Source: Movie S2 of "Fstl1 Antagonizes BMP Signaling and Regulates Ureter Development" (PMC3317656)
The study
The authors examine mouse embryos that lack Fstl1 (Fstl1-/-, exon 2 deleted) and compare their developing urinary tract with that of wild-type embryos, using histology, marker staining, proliferation and cell death assays, signalling assays and organ culture.

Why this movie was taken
It is part of the examination of ureter smooth muscle, as a test of its contractile function. A kidney with its attached ureter was dissected from an Fstl1-/- embryo at embryonic day 18.5, kept in an in vitro culture chamber on an Olympus inverted microscope, and filmed with the microscope's digital camera. The companion Movie S1 shows a wild-type ureter. Single panel. No stain or fluorescent marker is mentioned for this experiment, so the colours are not known to report anything; the view looks like transmitted light, but the paper does not state the imaging mode. Frame interval, total duration and scale are not given, and no clock or scale bar is printed.

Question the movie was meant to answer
Does the isolated mutant ureter show peristaltic movement, and if so, what is it like compared with wild type?

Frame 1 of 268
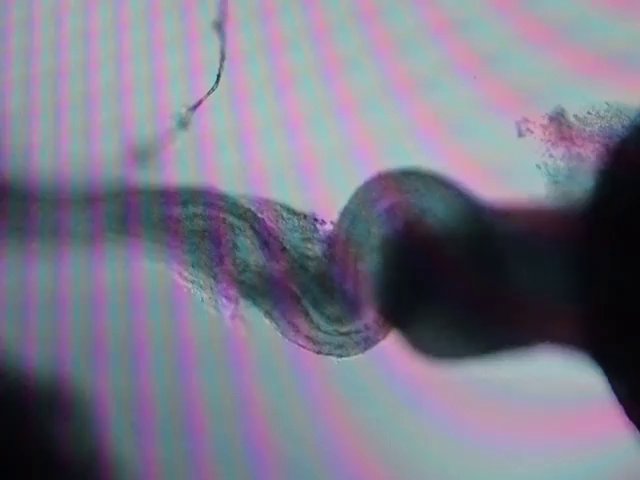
The ureter is a muscular tube that carries urine from kidney to bladder. A urothelium lines its lumen, smooth muscle surrounds that lining, and a loose connective-tissue adventitia lies outside. In other mouse work, peristalsis starts before birth, around the time the fetal kidney begins making urine. Pacemaker cells near the junction of renal pelvis and kidney fire spontaneously. Excitation then passes between coupled smooth muscle cells, calcium enters, and a ring of contraction travels toward the bladder. Because this rhythm arises in the tissue itself, an isolated kidney and ureter can still show it. The experiment therefore asks whether smooth muscle formed without Fstl1 can contract, and whether it coordinates those contractions into a travelling wave.

Here the opaque mass at one edge is most likely the kidney. The ureter leaves it as a broad, dark segment, makes a tight loop, and continues as a narrower, straighter tube. Lines running along the bend probably mark wall layers and the folded lumen. The broad, tortuous stretch near the kidney could reflect dilation and overgrowth in the mutant, but overlapping loops, slack after dissection or contraction at this instant could also contribute. No separate constriction ring stands out, and one frame cannot show whether the muscle is active or resting.

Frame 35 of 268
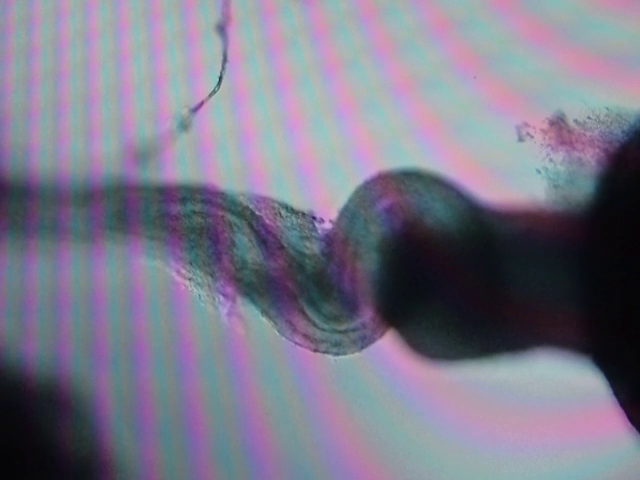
The mutant ureter stays close to its starting shape through this interval, and its smooth muscle shows no clear contraction wave. The broad segment beside the kidney keeps nearly the same width, the tight loop stays folded, and no narrowed ring moves along the tube toward the bladder.

The only change is a slight shift. The upper wall near the kidney settles a little, along with the kidney edge and the tissue beside it, while the lower bend and the narrower tube beyond it lift slightly. Weak muscle shortening, perhaps the start of a contraction, could tug the attached tissue this way, but so could slow drift or settling of the whole explant.

A quiet stretch does not show that the muscle cannot contract. In other mouse work, ureter contractions are separated by rest, while the pacemaker cells and muscle recover. Without a known frame interval, this pause cannot be compared with a normal one.

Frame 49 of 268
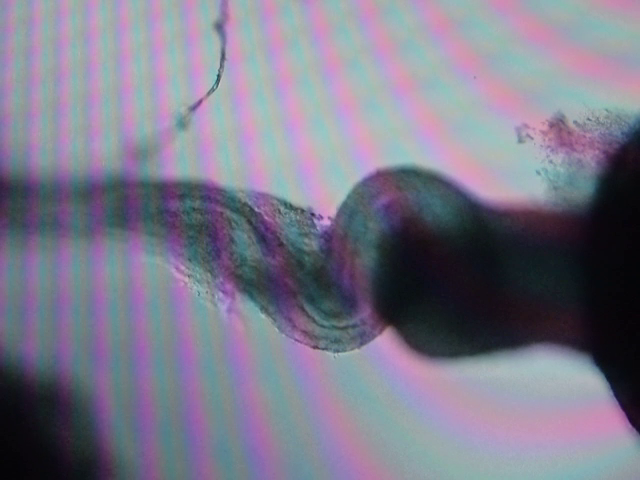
The smooth muscle of the opaque segment beside the kidney begins to contract. Its lower wall rises while its upper wall barely moves, so the tube narrows by about 3% next to the kidney, about 2% midway and about 1% toward the loop. Muscle shortening around or along the wall would squeeze it this way. Because the narrowing is deepest at the kidney end, excitation probably starts there; in other mouse kidneys, peristaltic contractions begin at the pelvis-kidney junction (PMC9614935).

The loop, lower bend and narrower tube shift slightly upward together, while the tissue beside the kidney settles a little the other way. These parts show no clear squeeze of their own and are probably tugged or tipped by the contracting segment, although release of elastic tension could add to the movement. The constriction is shallow, and the lumen cannot be seen through the opaque wall, so it is not yet clear that fluid is being pushed.

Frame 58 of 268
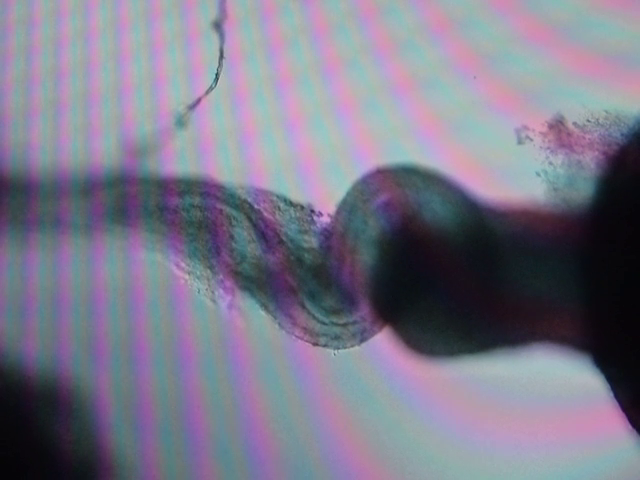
The contraction deepens and spreads along the opaque segment toward the loop. The part next to the kidney is now about 3-4% narrower than at rest, the middle about 3%, and the part nearer the loop about 2%, where the squeeze was only just detectable before. This order, kidney end first, is what a wave of excitation passing between coupled smooth muscle cells would produce.

The loop just beyond grows about 4% taller in outline, as its upper wall rises and its lower wall does not follow. Fluid pushed ahead of the squeeze could fill it, but a small roll of the curved tube would look the same. The lower bend and narrower tube rise about twice as far as the top of the loop, while the kidney-side tissue settles slightly the other way. That movement is probably the downstream tube being lifted by the contracting segment, with elastic tension as a lesser alternative.

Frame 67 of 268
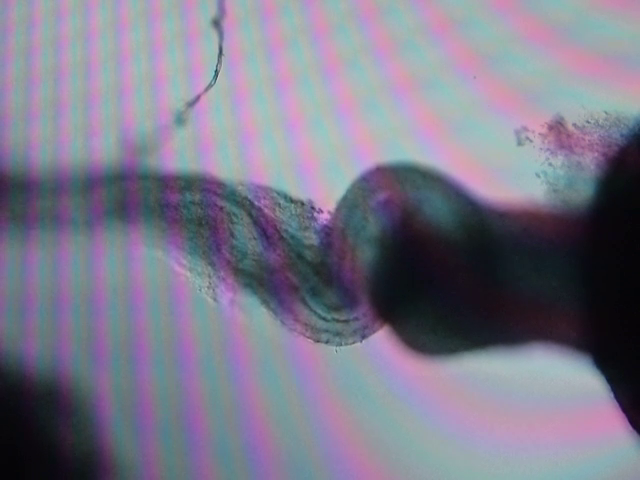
The constriction has moved toward the bladder: its deepest point now lies in the middle of the opaque segment, about 5% narrower than at rest, while the end next to the kidney holds at about 3-4%. The part nearest the loop has narrowed to about 3%. The smooth muscle made without Fstl1 can therefore contract and pass that contraction along this stretch, although the squeeze is shallow.

The thinnest part of the segment has itself become thinner, so a tapered tube merely sliding past would not explain the change. The loop remains taller than at rest, consistent with fluid pushed into it or with a roll. The lower bend and the narrower tube rise further, and the bend starts to shift toward the kidney. The kidney-side tissue settles a little more. Whether the wave crosses the loop cannot be seen yet, because that stretch overlaps itself and moves out of line.

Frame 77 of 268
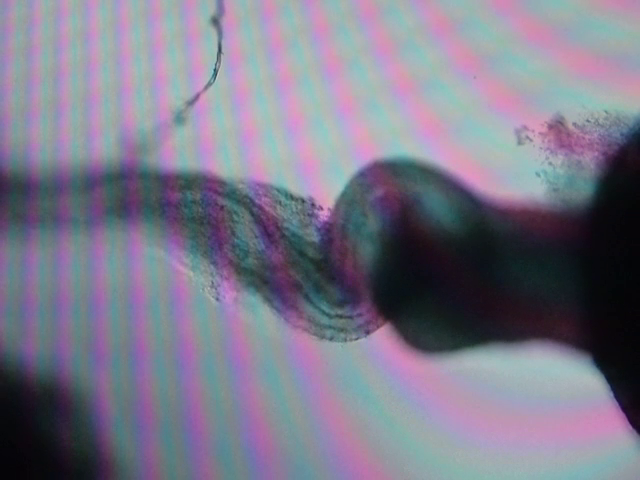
The contraction is now at its height in the opaque segment. The middle stays about 5% narrower than at rest, and the end next to the kidney holds at about 3-4%, so the smooth muscle is sustaining its squeeze over most of the segment at once.

The loop beside the segment, which earlier lagged, now rises slightly further than the lower bend, and its outline is about 5-6% taller than at rest because its upper wall rises more than its lower wall. Urine or bath fluid driven ahead of the squeeze could distend it this way; a roll of the loop remains possible. The bend is also drawn toward the kidney, while the narrower tube beyond it rises only a little. Lengthwise shortening would explain that pull: in rat ureter most muscle cells run lengthwise (PMC3897663), so a contraction may shorten the tube as well as narrow it. The tissue beside the kidney stops settling and begins to rise.

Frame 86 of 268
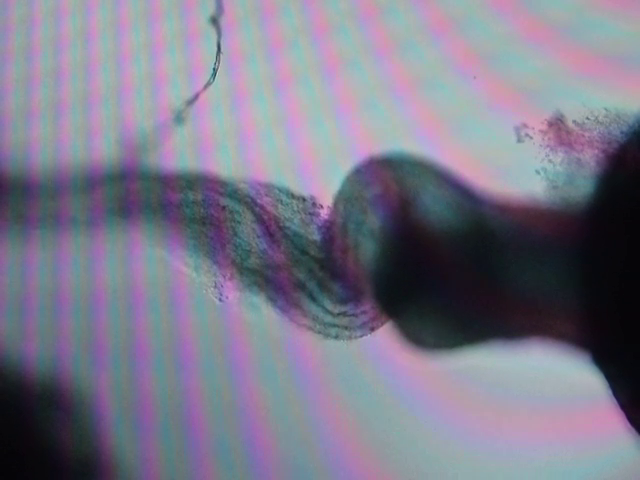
The middle of the opaque segment stays contracted, about 5% narrower than at rest, while the end next to the kidney starts to relax. Relaxation beginning where the contraction began is what a travelling wave leaves behind it, and it makes simple bending of the whole segment a poorer explanation.

The loop's upper wall rises more than its lower wall, so its outline stays about 5-6% taller than at rest. Fluid squeezed out of the opaque segment may be held there, although a roll of the curved tube would look the same. The lower bend rises only slightly but keeps moving toward the kidney, which could be lengthwise pull from the contracting muscle. The tissue beside the kidney also rises, back toward its starting place, so part of the loop's rise may belong to movement of the whole kidney end. The narrower tube toward the bladder barely moves, and no squeeze can be made out there.

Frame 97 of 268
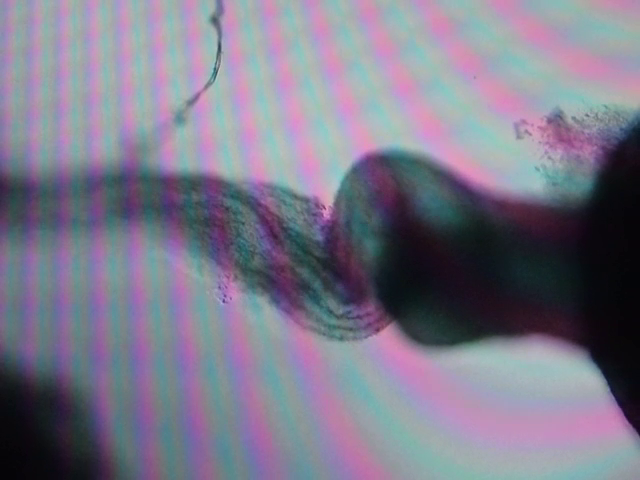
The part of the opaque segment next to the kidney is now well on the way back to its resting width, while the middle remains nearly 5% narrower. The contraction is therefore easing from the kidney end first, as behind a slow wave.

The loop reaches its highest point, and its outline stays about 5% taller than at rest, so the fullness seen earlier persists with only a slight decline. The kidney-side tissue rises by about as much as the loop, so this last rise is partly a movement of the whole kidney end and need not come from the loop's own muscle. The lower bend has stopped rising and just begins to dip, but it is still being drawn toward the kidney. Lengthwise shortening of muscle in the opaque segment or in the loop could cause that pull, while elastic tension in the fold remains an alternative. The narrower tube beyond settles slightly, with no visible ring of its own. The deeper contrast of the opaque segment is shared by the background and does not report contraction.

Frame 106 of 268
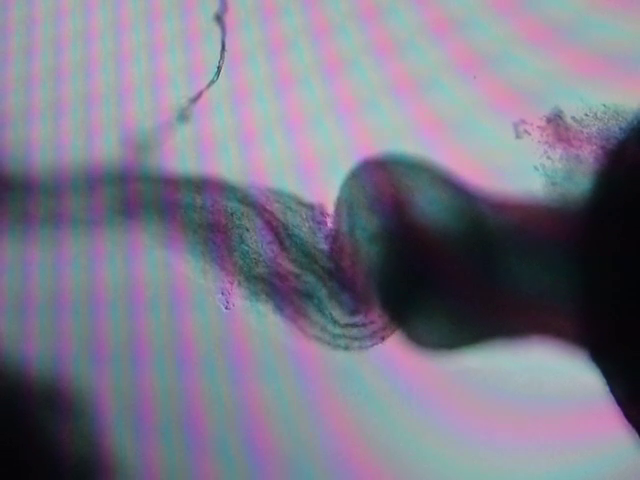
The movement downstream reverses as the contraction in the opaque segment begins to ease. The middle of the segment recovers slightly, to about 4% narrower than at rest, and the part next to the kidney is close to relaxed. The lower bend now drops, faster than anything before, and continues to be drawn toward the kidney. It turned first; the loop follows later, falling by about half as much, and its outline becomes less tall.

Two processes could combine here. The loop would sink as the upstream squeeze that lifted it lets go and any fluid leaves it. The pull on the bend is harder to explain by recoil, because the tissue strand on the narrower tube also starts to shift toward the kidney. The contraction has probably passed beyond the loop, shortening the bend or the narrower tube lengthwise, but that stretch shows no clear narrowing. The kidney edge is nearly still, which argues against a bulk shift of the explant.

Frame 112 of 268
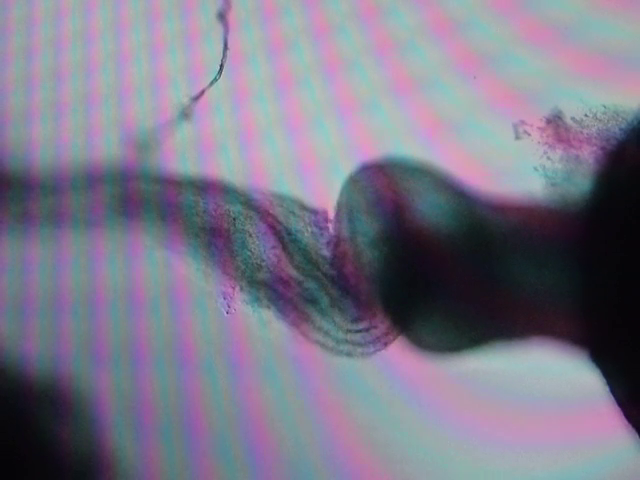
The opaque segment goes on relaxing slowly, its middle now just under 4% narrower than at rest, while the bend beyond the loop continues to be pulled. The lower bend drops and slides a little deeper behind the loop toward the kidney. The loop drops by about half as much or slightly more, losing part of its earlier height, and the kidney edge is nearly still.

The strand on the narrower tube also shifts kidneyward, so that tube appears to be drawn along its length. Smooth muscle shortening lengthwise in the bend or narrower tube would do this and would fit a contraction that has moved on from the opaque segment; this is an inference, because no narrowing ring can be followed through the bend. Recoil of the loop as the upstream squeeze eases can explain the descent but less easily the kidneyward pull on the strand.

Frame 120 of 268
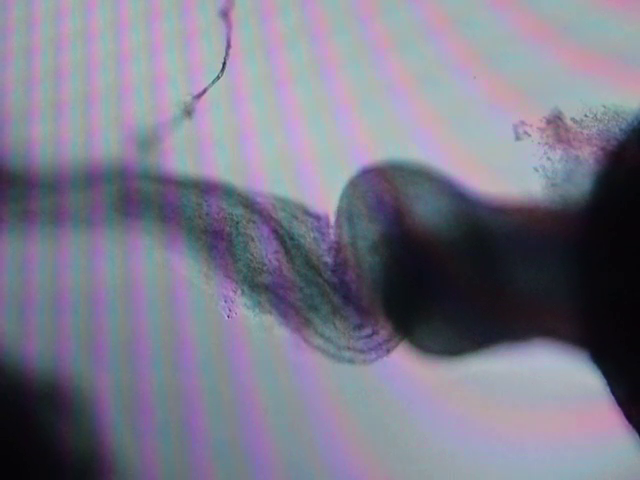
The smooth muscle of the opaque segment is still partly contracted, with its middle about 3-3.5% narrower than at rest, and it keeps widening slowly as calcium presumably falls. The squeeze has therefore outlasted its peak by many frames, a sluggish release.

Downstream, the lower bend keeps descending and slips a little further toward the kidney, the loop falls by about half as much, and the strand on the narrower tube is again tugged kidneyward. The narrower tube itself rises slightly while the bend falls, so the stretch between them becomes steeper; this is not the whole explant sinking together. Lengthwise muscle shortening in the narrower tube, following the wave down from the opaque segment, would probably do this. Recoil of the loop as the upstream muscle relaxes could account for much of the descent. No narrowing ring can be picked out in the bend, where both walls move alike.

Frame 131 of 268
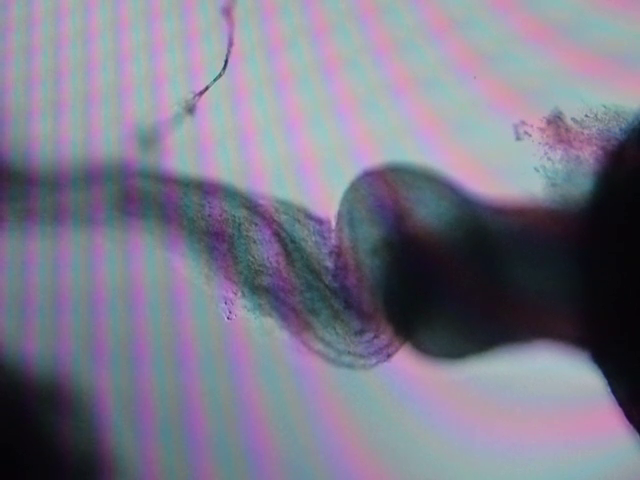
The opaque segment is relaxing more clearly: over its middle, roughly half of the narrowing has now been lost, while the end near the kidney relaxed earlier. The slow, ordered release supports a real contraction there and not mechanical settling of the preparation.

The lower bend continues to descend, but its movement toward the kidney has stopped, so the lengthwise pull on it has reached its limit. The loop falls by about half as much as its upstream support eases. The strand on the narrower tube still shifts slightly kidneyward, and that tube rises a little as the bend drops, so some tension remains along it. Shortened muscle in the narrower tube is the likeliest source, although the tube is out of focus and its width cannot be trusted. The bend's wall layers keep their spacing and show no ring. The sharper tissue contrast extends to the background, so it does not indicate muscle activity.

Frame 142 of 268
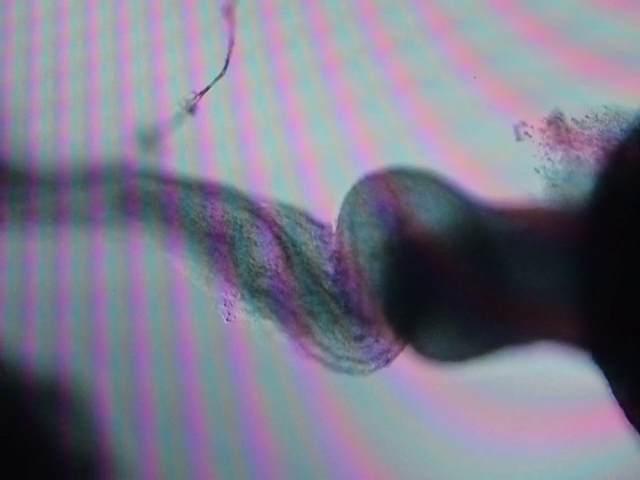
The muscle of the opaque segment approaches its resting length: the part nearest the loop is almost back to resting width, and the middle is only about 2% narrower than at rest. Relaxation is therefore well advanced, though slower than the contraction that preceded it.

The lower bend still descends, but it now backs away slightly from the kidney, so the kidneyward pull has begun to release. The loop falls by about two-thirds as much and settles toward its starting outline. The narrower tube, which had been rising, starts to come down, and the strand on it holds still. Together these changes suggest that muscle shortening beyond the loop is also ending, with elastic recoil and loss of support from the relaxing opaque segment lowering the fold. The kidney edge moves little. The bend's wall layers keep their spacing, so no constriction can be followed through it toward the bladder.

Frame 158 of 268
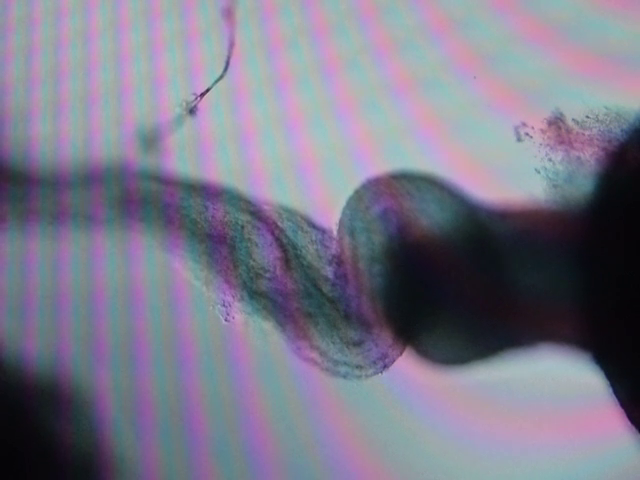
The opaque segment has nearly finished relaxing: the half nearer the loop is back at its resting width, and only about 1% of narrowing remains toward the kidney. The loop is also close to its starting height, so any fluid that filled it has probably left or drained back.

The loop and the lower bend now sink by almost the same small amount, as expected if the relaxed upstream tube no longer holds them up. The bend also continues to back away from the kidney, so the earlier lengthwise pull is being released. The narrower tube comes down slightly, and the strand on it barely moves. Passive recoil and sagging of the fold explain this stage well, because they follow a contraction that has just ended upstream. No second squeeze starts in the opaque segment, and no narrowing ring is visible in the bend.

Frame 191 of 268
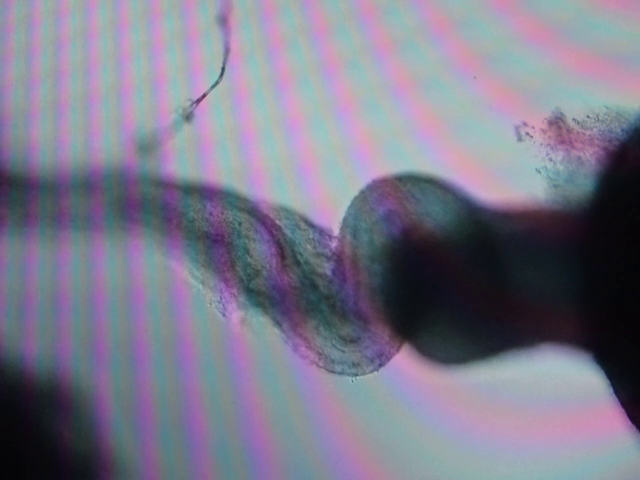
With the opaque segment back at about its resting width, the mutant ureter recoils. The lower bend stops descending, then slowly rises and backs further away from the kidney, slipping out a little from behind the loop. The strand on the narrower tube also shifts away from the kidney, and that tube comes down toward its starting level, so the whole downstream stretch is undoing its earlier displacement.

Relaxing lengthwise muscle and the elastic wall of the tube would let the fold open like this, since sagging alone should not reverse. The loop does not join in: its upper wall settles slightly while its lower wall rises a little, leaving it about 2% less tall than at the start. It may have lost fluid or rolled slightly; a weak squeeze of its own cannot be excluded. No new contraction begins in the opaque segment, so the ureter is resting after one contraction.

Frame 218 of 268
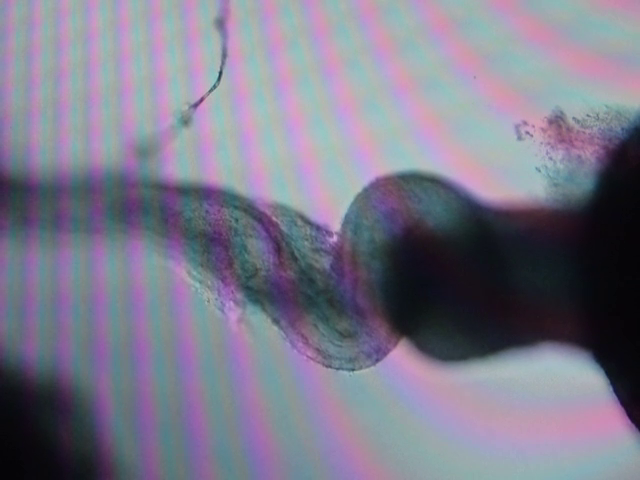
The mutant ureter keeps recoiling, and the loop beside the kidney now joins in. The lower bend rises furthest and backs away from the kidney, the walls of the loop follow by between a quarter and a half as much, and the strand on the narrower tube shifts slightly away from the kidney. This undoes the last stage of the earlier displacement, as expected when smooth muscle has relaxed and the tube's elastic wall restores the fold.

The opaque segment stays at about its resting width, so the movement is recovery and not a new squeeze. The loop's walls move almost together, so the slightly smaller outline it gained earlier changes little. The recoil is slow and smooth, and tension from the tube beyond the field could contribute. No second contraction starts, so the rhythm of this ureter cannot yet be judged.

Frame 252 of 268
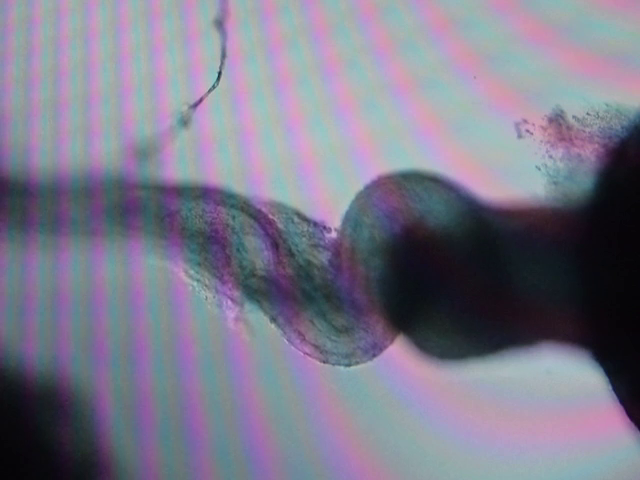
The mutant ureter continues its slow recoil, and most of the movement is now in the lower bend. The bend rises gradually and backs away from the kidney, sliding a little further out from behind the loop. The loop rises less than half as far, so the fold is opening by small steps, with no new kidneyward pull.

The opaque segment keeps its resting width, so its smooth muscle is quiet and the tube's elastic wall is probably restoring the shape after the contraction. Tension from the tube beyond the field could look the same. The loop's opposite walls rise together and the bend's wall layers keep their spacing, so neither is visibly squeezed. With the movie nearly over, the ureter has shown one contraction and a long recovery, with no second wave, so its contraction rate cannot be measured.

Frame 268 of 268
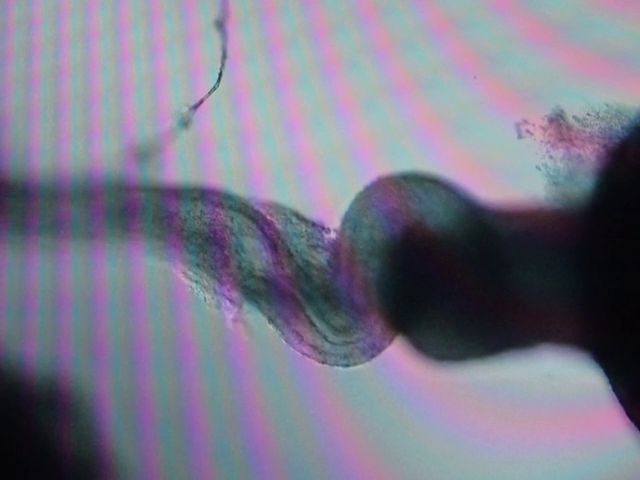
The mutant ureter's slow recoil has all but stopped, and its smooth muscle is at rest. The opaque segment is at its resting width, the lower bend has stopped rising and backs only slightly further away from the kidney, and the loop settles by a very small amount with its two walls moving together. This settling is too small to count as a second contraction.

Over the whole recording, the ureter made one contraction. The opaque segment narrowed from the kidney end toward the loop by about 5-6%, stayed narrowed for some 60-80 frames, relaxed, and left the downstream loop and bend to be displaced and then recoil. The muscle formed without Fstl1 therefore can contract and pass a wave along this stretch. Whether the wave reached the bladder side is unclear, because no ring could be followed through the bend and narrower tube. A shallow or slow squeeze could come from a weak muscle layer, a dilated tube or poor spread of excitation; unlabelled images cannot separate these.

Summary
The ureter moves urine by pacemaker-driven waves: excitation spreads between smooth muscle cells, and a constriction travels from kidney to bladder. In other mouse kidneys these contractions start at the pelvis-kidney junction (PMC9614935). The Fstl1-/- ureter, filmed without a known time scale, rests until about frame 35 and then makes one contraction. The opaque segment narrows first next to the kidney, at about frames 37-49, and half of the narrowing is reached progressively later toward the loop, by about frame 58. It is deepest, 5-6%, at about frames 67-86. The kidney end relaxes first, and the rest regains its width by about frame 158. As the squeeze spreads, the loop, bend and narrower tube are lifted, the loop becomes about 5% taller, and from about frame 67 the bend is drawn toward the kidney. From about frame 90 the bend turns and drops, passing its starting level. Its kidneyward pull ends at about frame 126, it stops sinking near frame 165, and it then recoils slowly to near its starting position. The tissue beside the kidney also shifts a little, down until about frame 67 and back by about frame 100. Fluid pushed into the loop and lengthwise muscle shortening probably explain the downstream movement, but rolling and elastic recoil contribute.

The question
The isolated mutant ureter does contract, and over the visible opaque segment the contraction travels away from the kidney. Frames 35, 49, 67 and 97 show the narrowing start, spread and begin to ease from the kidney end; frames 158 and 268 show relaxation and recoil. This is peristalsis-like, but I could not follow a ring through the bend and narrower tube, so transport toward the bladder is not shown. The wild-type ureter in Movie S1 also makes a single contraction. Its wall narrows by roughly 3-9%, similar to the mutant, but at each place the squeeze lasts about 15-40 frames against 60-80 in the mutant. If the two movies share a frame rate, which is not stated, the mutant contracts and relaxes more slowly without a clearly weaker squeeze. One contraction in one explant of each genotype cannot give a rate or establish a phenotype.

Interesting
The ureter may twist as it bends. In frames 112 and 158, the ragged tissue along its edge is partly hidden and the wall lines look rearranged; both largely return in frame 268. Oblique or lengthwise muscle could cause this, and rat ureter muscle runs mostly lengthwise (PMC3897663), though focus changes could too. My confidence is moderate. Track surface beads in three dimensions and stain muscle orientation.

The loop fills out while the segment above it is squeezed. It is about 5% taller at frames 77-97, back to its starting height at frame 158, and slightly smaller at the end. A bolus pushed from upstream would do this, and a roll of the loop is the main alternative. My confidence is moderate for the shape change and low for the cause. Image dye in the lumen alongside a muscle calcium reporter, with and without a calcium-channel blocker.

The mutant ureter is broad and tightly looped near the kidney but narrower beyond. The wild-type ureter in Movie S1 is also broader near its kidney but runs in a gentle curve, so the loop is the more striking difference. It could reflect overgrowth, dilation or dissection slack. Compare intact littermates' ureter lengths and diameters, and perfuse the lumen to test for obstruction.

